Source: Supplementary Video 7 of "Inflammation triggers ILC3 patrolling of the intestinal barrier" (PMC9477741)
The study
The authors use two-photon microscopy in living, anaesthetised mice to film ILC3s in the opened terminal ileum, and test whether T cells, chemokines and bacterial signals affect how these cells behave.

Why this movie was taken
It combines two conditions, T cells and acute inflammation. Rag2−/− RorcGFP Il22TdT mice, which lack their own T and B cells, received CFP-labelled T cells two weeks earlier. They were then injected intravenously with bacterial flagellin, used to mimic infection-induced inflammation, and filmed in the villi 5 h later. Green (GFP) marks Rorc-expressing ILC3s, red (TdTomato) reports Il22 expression, and blue (CFP) marks transferred T cells; cells with both green and red look orange to whitish. The main view is a 2D projection of a Z-stack; the white square highlights ILC3s and is enlarged at right. Stacks were typically taken every 60 s. A clock is printed at lower right. Scale bar 50 µm.

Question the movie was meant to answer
How do villus ILC3s behave after flagellin when T cells are present?

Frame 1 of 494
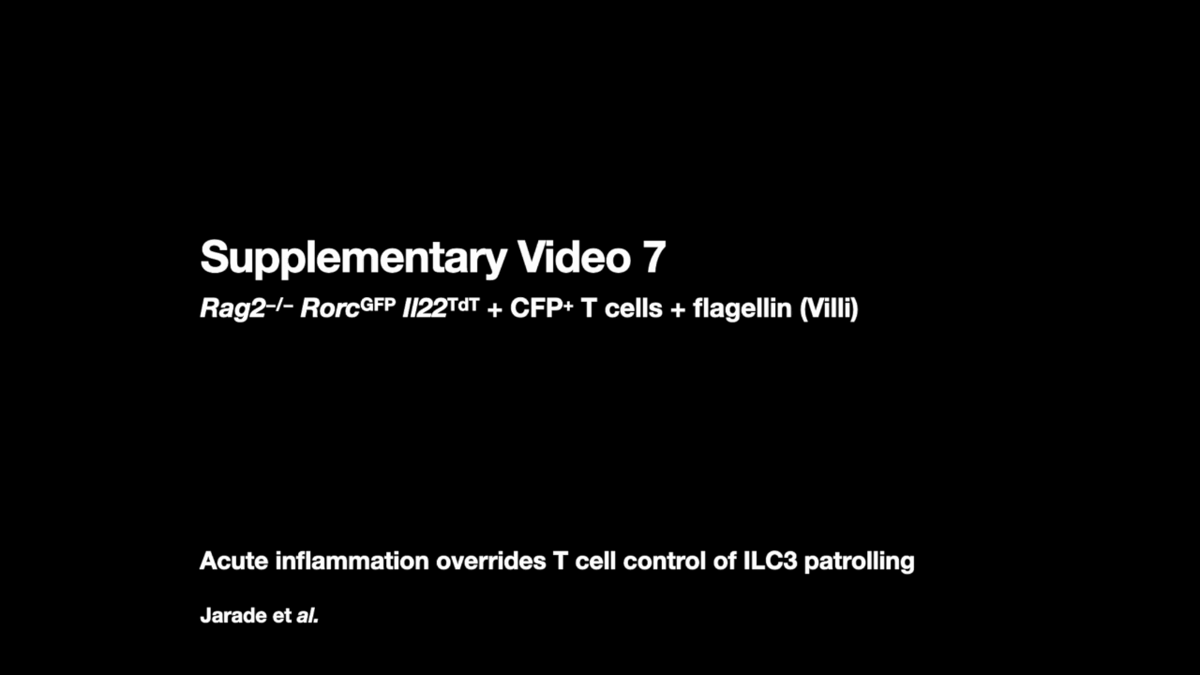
Group 3 innate lymphoid cells (ILC3s) live in the lamina propria, the connective tissue core of each villus, just beneath the epithelium that faces gut bacteria. They depend on the transcription factor RORγt, encoded by Rorc, so GFP identifies them here, while TdTomato reports Il22 expression. IL-22 acts mainly on epithelial cells, which respond with antimicrobial proteins and barrier repair. From other work, flagellin triggers TLR5 on myeloid cells, including dendritic cells, whose IL-23 drives ILC3s to make IL-22 within hours. T cells are known to restrain this system: in mice lacking lymphocytes, ILC3s tend to be chronically activated, probably because commensals are less well contained and T cells are not limiting IL-23.

The experiment sets these influences against each other. Transferred CFP-labelled T cells have had two weeks to settle in a Rag2-deficient host, and flagellin has had 5 h to act. If T cell restraint holds, ILC3s should mostly stay in place; if inflammation prevails, they should crawl through the villus core, perhaps with more Il22 reporter.

No tissue is visible yet, so the cells' state is unknown. The title card says inflammation overrides T cell control of "patrolling"; that is the authors' conclusion, to be checked against cell movement.

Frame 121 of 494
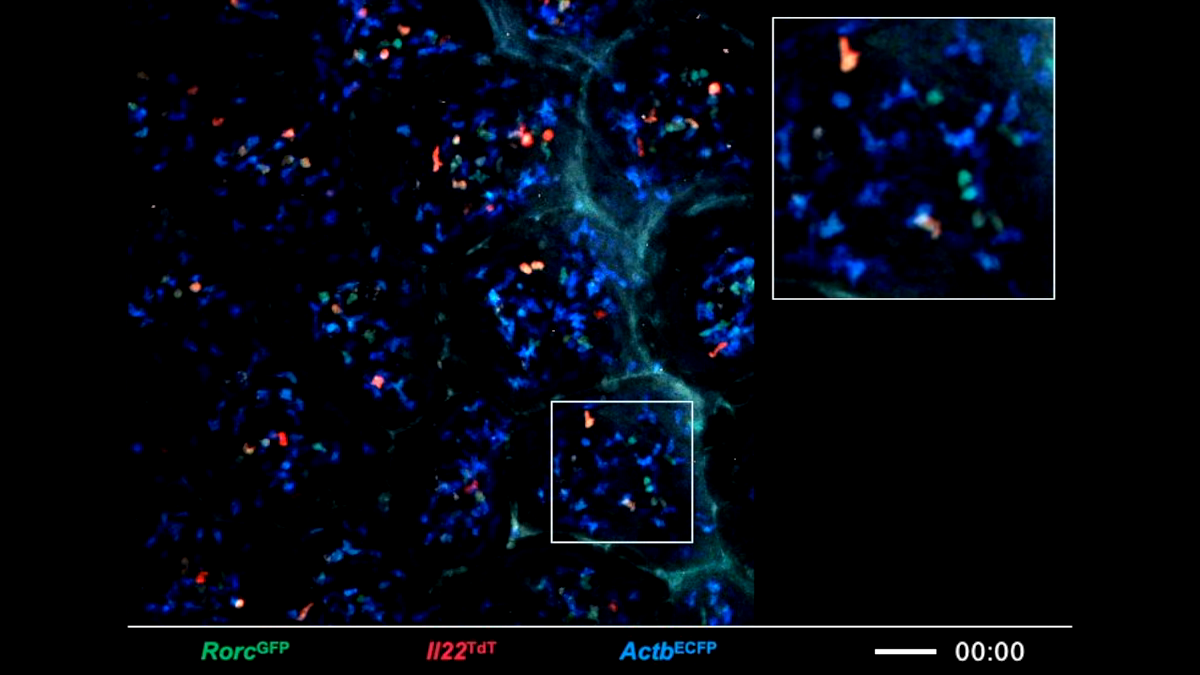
The transferred T cells have colonised the villi and now share the lamina propria with resident ILC3s. CFP-labelled cells, many irregular or branched in outline, fill the villus cores in rounded clusters and clearly outnumber the ILC3s; the dark bands around the clusters are probably unlabelled epithelium and the spaces between villi. ILC3s therefore sit within a T cell-rich tissue, where T cells can limit them through shared cytokines without necessarily touching them.

The ILC3s are not uniform: some carry GFP alone, while others also carry TdTomato, so only part of the population reports Il22. A few cells look TdTomato-bright with little GFP, probably ILC3s with weak Rorc signal. Without a pre-flagellin view, this cannot be credited to inflammation.

Both rounded and elongated ILC3s are present, including an elongated double-positive cell in the enlarged villus. Elongation fits crawling, but the clock reads 00:00, so movement is still untested.

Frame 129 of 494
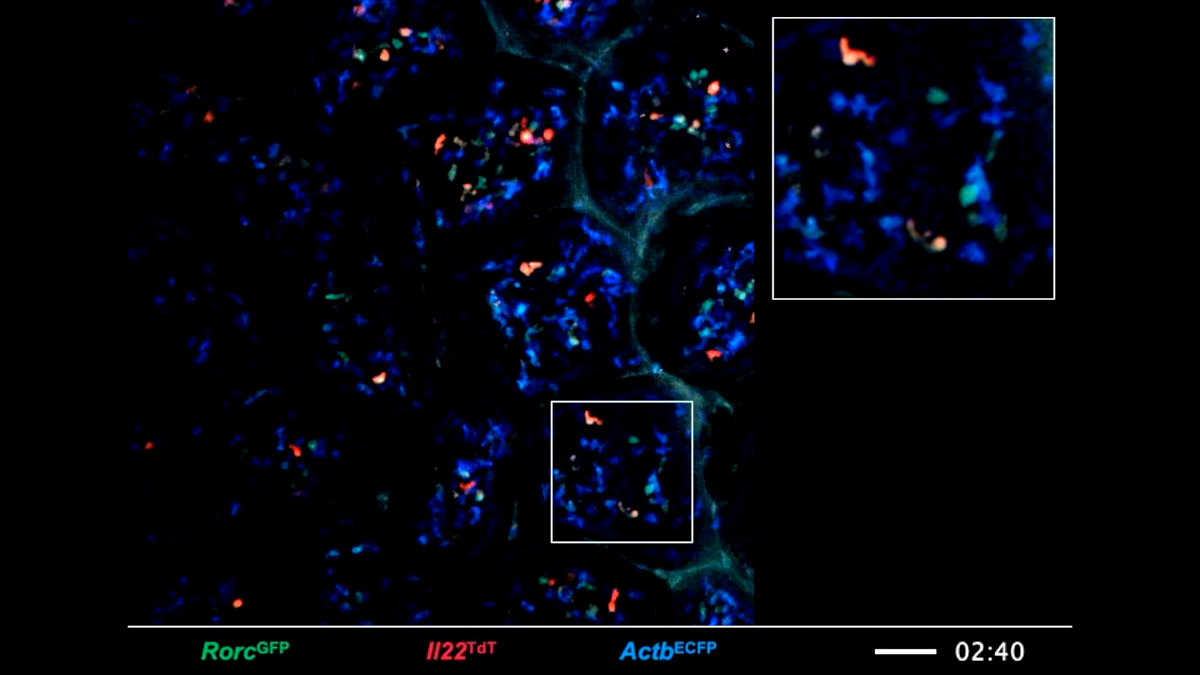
Some Il22-reporting ILC3s are actively remodelling their cell bodies despite the surrounding T cells, though few have clearly travelled. In the enlarged villus, the lower double-positive cell goes from compact to branched to a rounded body with a long, thin curved process within 2 min 40 s, while its body shifts by about a cell length. The upper one stays anchored and pushes out a side arm. Changes this fast probably reflect actin-driven protrusion and myosin contraction as the cells probe gaps in the lamina propria; they are too quick to need new gene expression.

Not all ILC3s behave this way: a GFP-only cell near the villus centre barely moves. T cells also change shape and regroup, and some now lie against a GFP-positive ILC3, but overlap in a projection does not prove contact.

Many cells fade in neighbouring villi, probably through a shift in focal depth, so this is not evidence of departure. Whether this probing becomes sustained patrolling remains open.

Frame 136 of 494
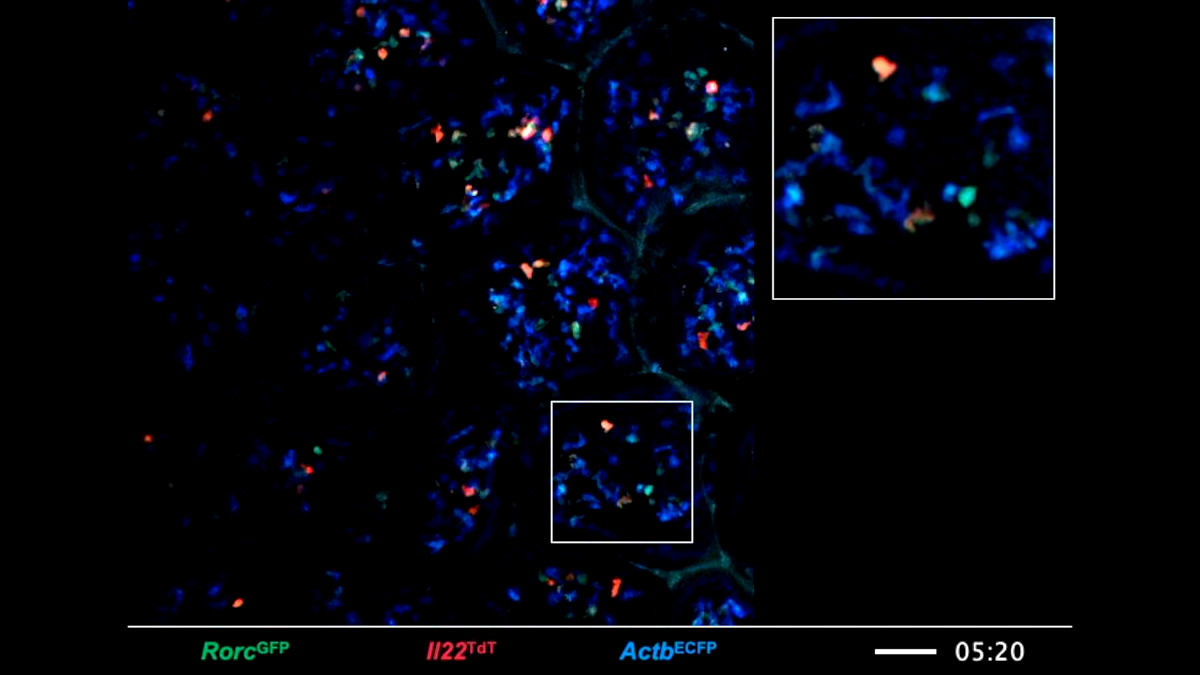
The Il22-reporting ILC3s in the enlarged villus now go beyond probing and begin to crawl. The upper one, which earlier seemed anchored, moves about 13 µm toward the villus centre, nearly all of it by 04:00 and so at close to 10 µm/min. It then almost stops and pulls its arm into a rounded body. Nearby GFP-only ILC3s hold position, so tissue drift cannot explain this.

The lower cell appears to reverse. Its long process is gone by 04:00, when the bulk of the cell lies on the side where the process had extended, with a thin tail behind; it then shifts further and becomes ragged. Probably the process found a passage and contraction pulled the body into it, a stop-and-go pattern typical of leukocytes in dense tissue.

T cells reshape and regroup around them without halting this. Many ILC3s in other villi stay in place, so motility remains patchy, and without a no-flagellin comparison it cannot yet be credited to inflammation.

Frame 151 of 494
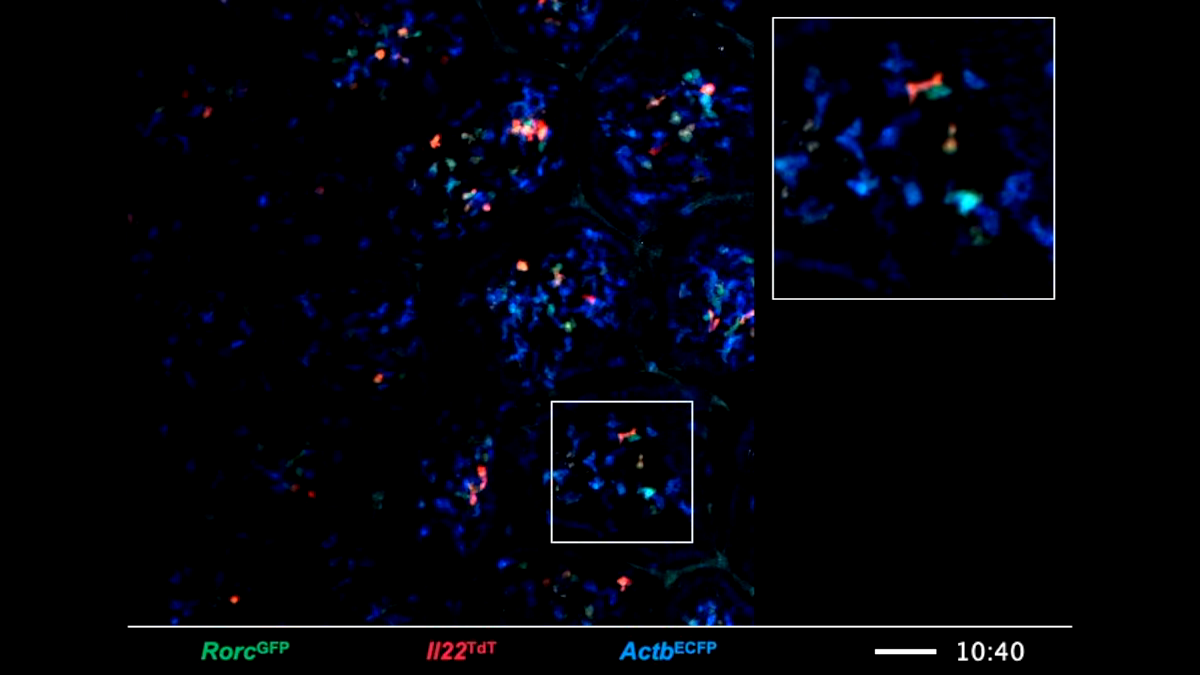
The Il22-reporting ILC3s now sustain their crawling, which is the first clear patrol-like behaviour here. The lower double-positive cell travels roughly 35 µm net in 5 min 20 s. It runs at about 9–12 µm/min until 09:20, then slows as it thins to a narrow, two-lobed form. On the way it passes a GFP-only ILC3 that stays put. The two overlap at 08:00, and by 09:20 the mobile cell has moved beyond it with a thin tail pointing back, probably a uropod being pulled in by myosin contraction. The encounter does not arrest it, nor do the T cells it overlaps.

The upper cell pauses until 06:40, then elongates and moves nearly 20 µm, ending stretched against another stationary GFP-only ILC3.

Movement thus coincides with Il22 reporting in this villus, perhaps marking more activated cells. Double-positive ILC3s elsewhere that mostly reshape in place show that reporter expression alone does not ensure travel.

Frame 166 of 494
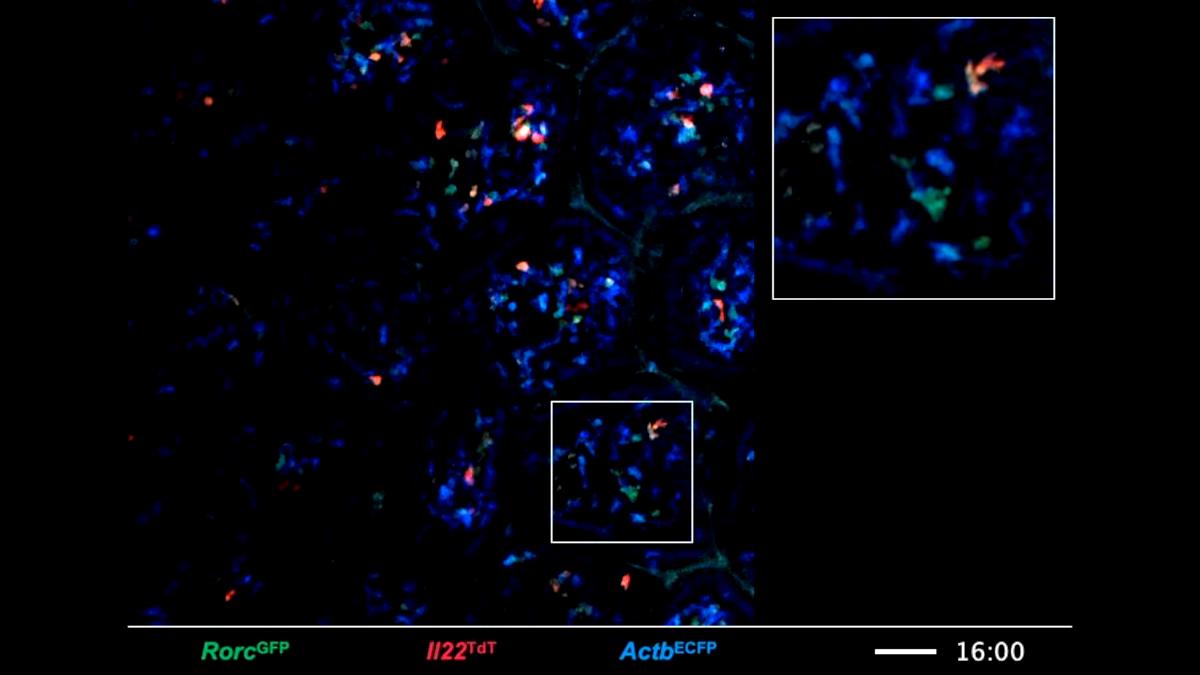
The two Il22-reporting ILC3s keep patrolling, each covering roughly 25 µm, and their paths converge. The upper cell stretches past the stationary GFP-only ILC3 by 12:00 and moves fastest over the next 80 s, about 9 µm/min, before slowing. The lower cell follows more steadily, forking, then compacting, and reaches the same GFP-only cell at 14:40. It probably lets go soon after: by 16:00 both double-positive cells appear to lie against or over each other, leaving that neighbour behind. They may be using the same gap in the matrix or following a common cue; the frames cannot separate these.

A GFP-positive ILC3 near the villus centre, earlier overlapped by a T cell, also seems to branch and shift about 13 µm, although a second dim GFP cell nearby makes its identity uncertain. This weakens my earlier link between movement and Il22 reporting: cells without visible TdTomato may also become motile. In other villi, several double-positive ILC3s still mostly reshape in place.

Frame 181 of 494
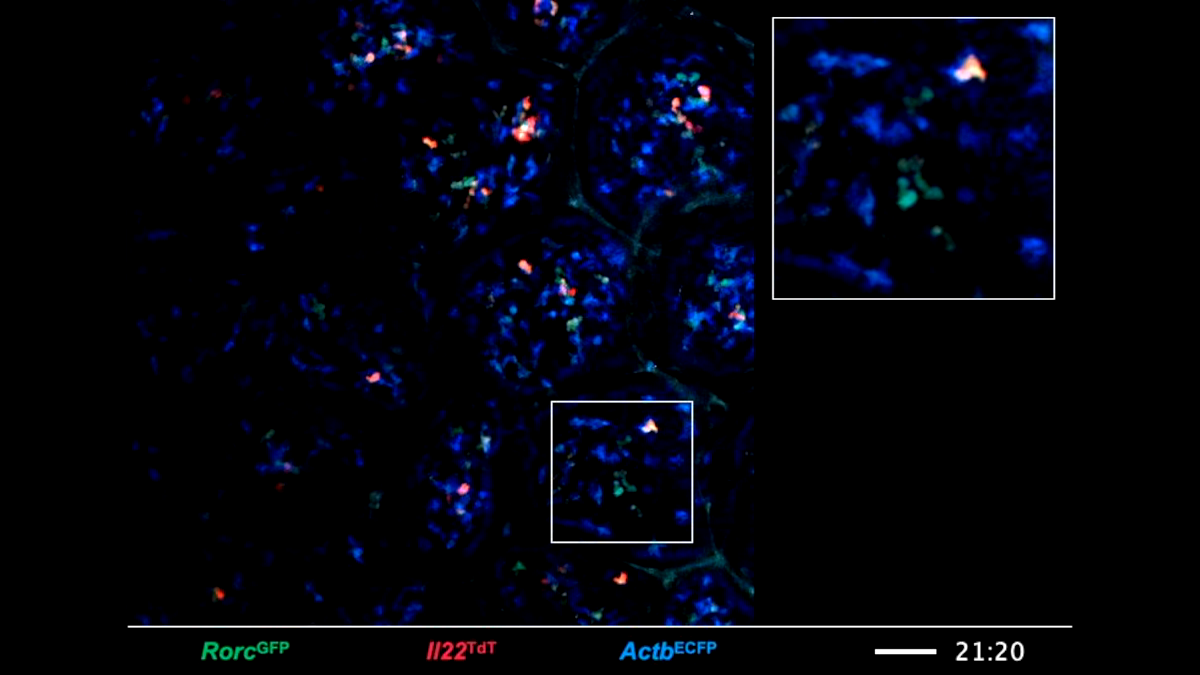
The two Il22-reporting ILC3s that converged now stop travelling but keep reshaping. Over 5 min 20 s the pair shifts only about 6 µm, little more than could come from slight tissue drift, while its outline goes from ragged to stretched, to two side-by-side lobes at 20:00, then to one compact body. They have probably kept protruding without gaining net traction, perhaps held by a tight gap, by each other or by a local signal. Their greater brightness at 21:20 fits rounding and overlap better than new Il22 expression.

The GFP-only ILC3s near the villus centre also remodel without going far. The triangular one resolves into lobes with branching arms, so it may always have been two cells, which makes its earlier 13 µm shift less secure. A smaller one below seems to move about 15 µm, but it dims and thins, so its identity is uncertain.

Motility continues elsewhere: a double-positive ILC3 in a neighbouring villus contracts from elongated to lobed and shifts about 15 µm. Patrolling is thus intermittent, with T cells still rearranging throughout.

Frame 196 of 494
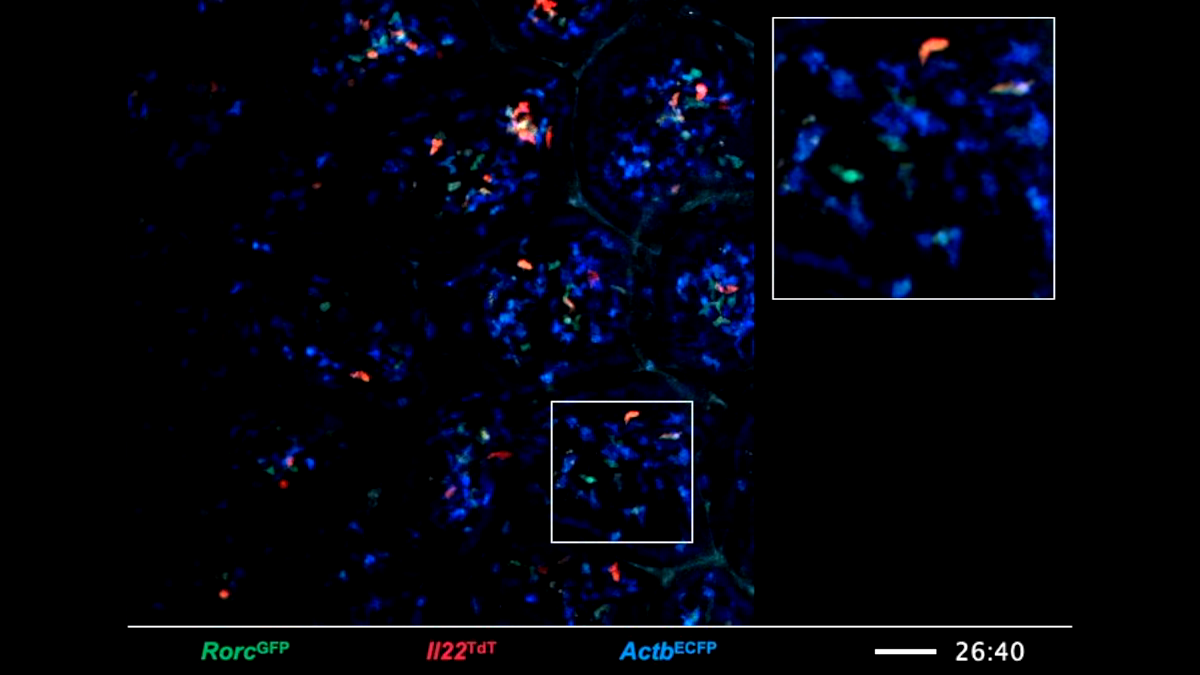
The two Il22-reporting ILC3s were only briefly held together. They remain overlapped until 24:00, are resolved by 25:20, and end about 35 µm apart on opposite sides of their meeting place. Separation so soon after the pause fits a transient contact or shared tight gap better than lasting adhesion. One is now TdTomato-rich and curved, the other paler and stretched beside or over a T cell; which is which is uncertain.

GFP-only ILC3s are also becoming motile. The cluster near the villus centre resolves into several bodies by 24:00, and its brightest cell then moves about 16 µm outward in 2 min 40 s before compacting. This corrects my earlier link between travel and Il22 reporting: visible TdTomato is not required.

In the villus alongside, one TdTomato-bright body becomes two, probably overlapping cells parting rather than division; one ends elongated about 40 µm away, near that villus's margin. T cell presence is not stopping this crawling, though other ILC3s stay local.

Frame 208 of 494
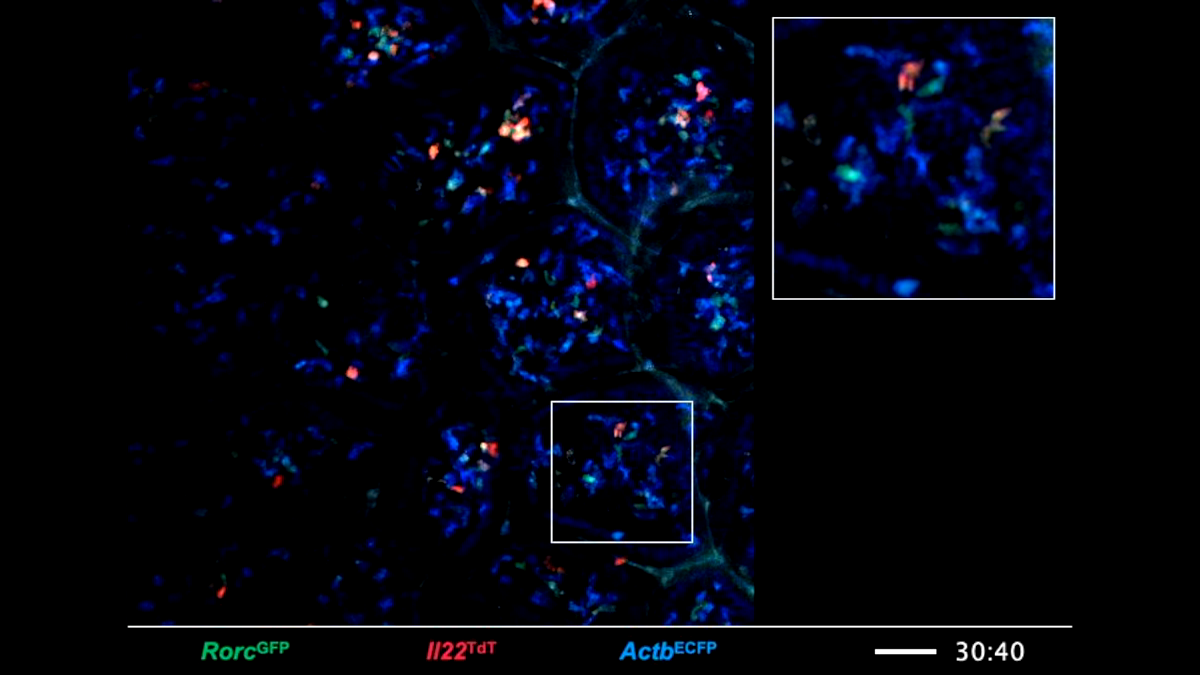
The two Il22-reporting ILC3s in the enlarged villus have turned back from its edge and crawl inward again, which fits local back-and-forth surveillance better than one-way exit. The TdTomato-rich cell covers about 14 µm in 4 min, changing from curved to stretched to forked. The paler one travels a slightly longer, bent path, compacting by 28:00 and re-extending by 29:20. A rounded T cell at the villus edge stays put, so tissue drift does not account for this. At roughly 3–7 µm/min, both are slower than during the earlier runs, probably because they are reorienting and testing new protrusions.

The brightest GFP-only ILC3 spreads, shifts several micrometres, then compacts almost where it began, with T cells gathering over it. It may be held by adhesion, though T cell contact cannot be established here.

In the villus alongside, the TdTomato-bright cell that reached the margin rounds up and moves about 12 µm back inward, ending beside a GFP-positive ILC3.

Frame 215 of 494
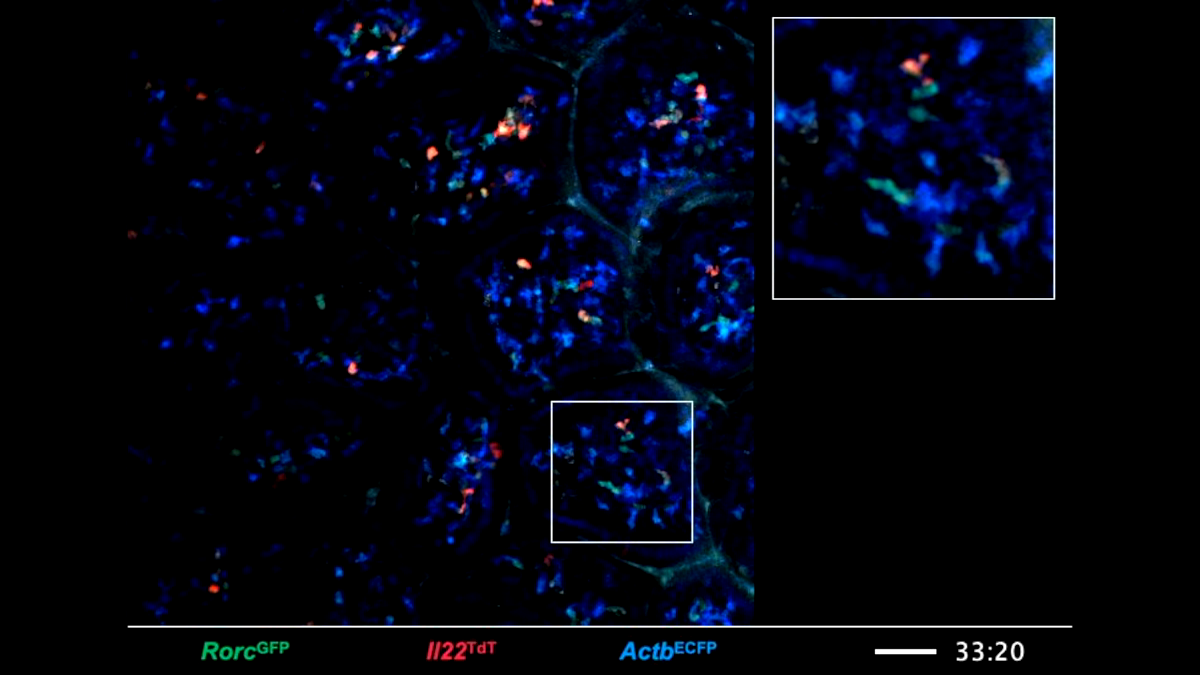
The brightest GFP-only ILC3 near the villus centre breaks out of its pause and crawls, so my suggestion that adhesion might hold it now looks weak, unless that adhesion was brief. It changes from a compact body under T cells to a stretched, two-lobed one by 32:00, then moves on as a slender cell, about 17 µm in 2 min 40 s. Its leading end finishes beside another T cell cluster, so T cell proximity neither fixes it nor clearly diverts it.

The paler Il22-reporting ILC3 keeps a similar pace, about 7 µm/min, bending and forking before stretching into an arc. This probably reflects one protrusion winning over its competitors. The TdTomato-rich cell instead reshapes within about 5 µm, ending against or over a GFP-only ILC3.

T cells are motile too: the one I used as a stationary reference at the villus edge appears to branch and move about 19 µm inward. The tissue outline there barely shifts, so drift does not explain these movements.

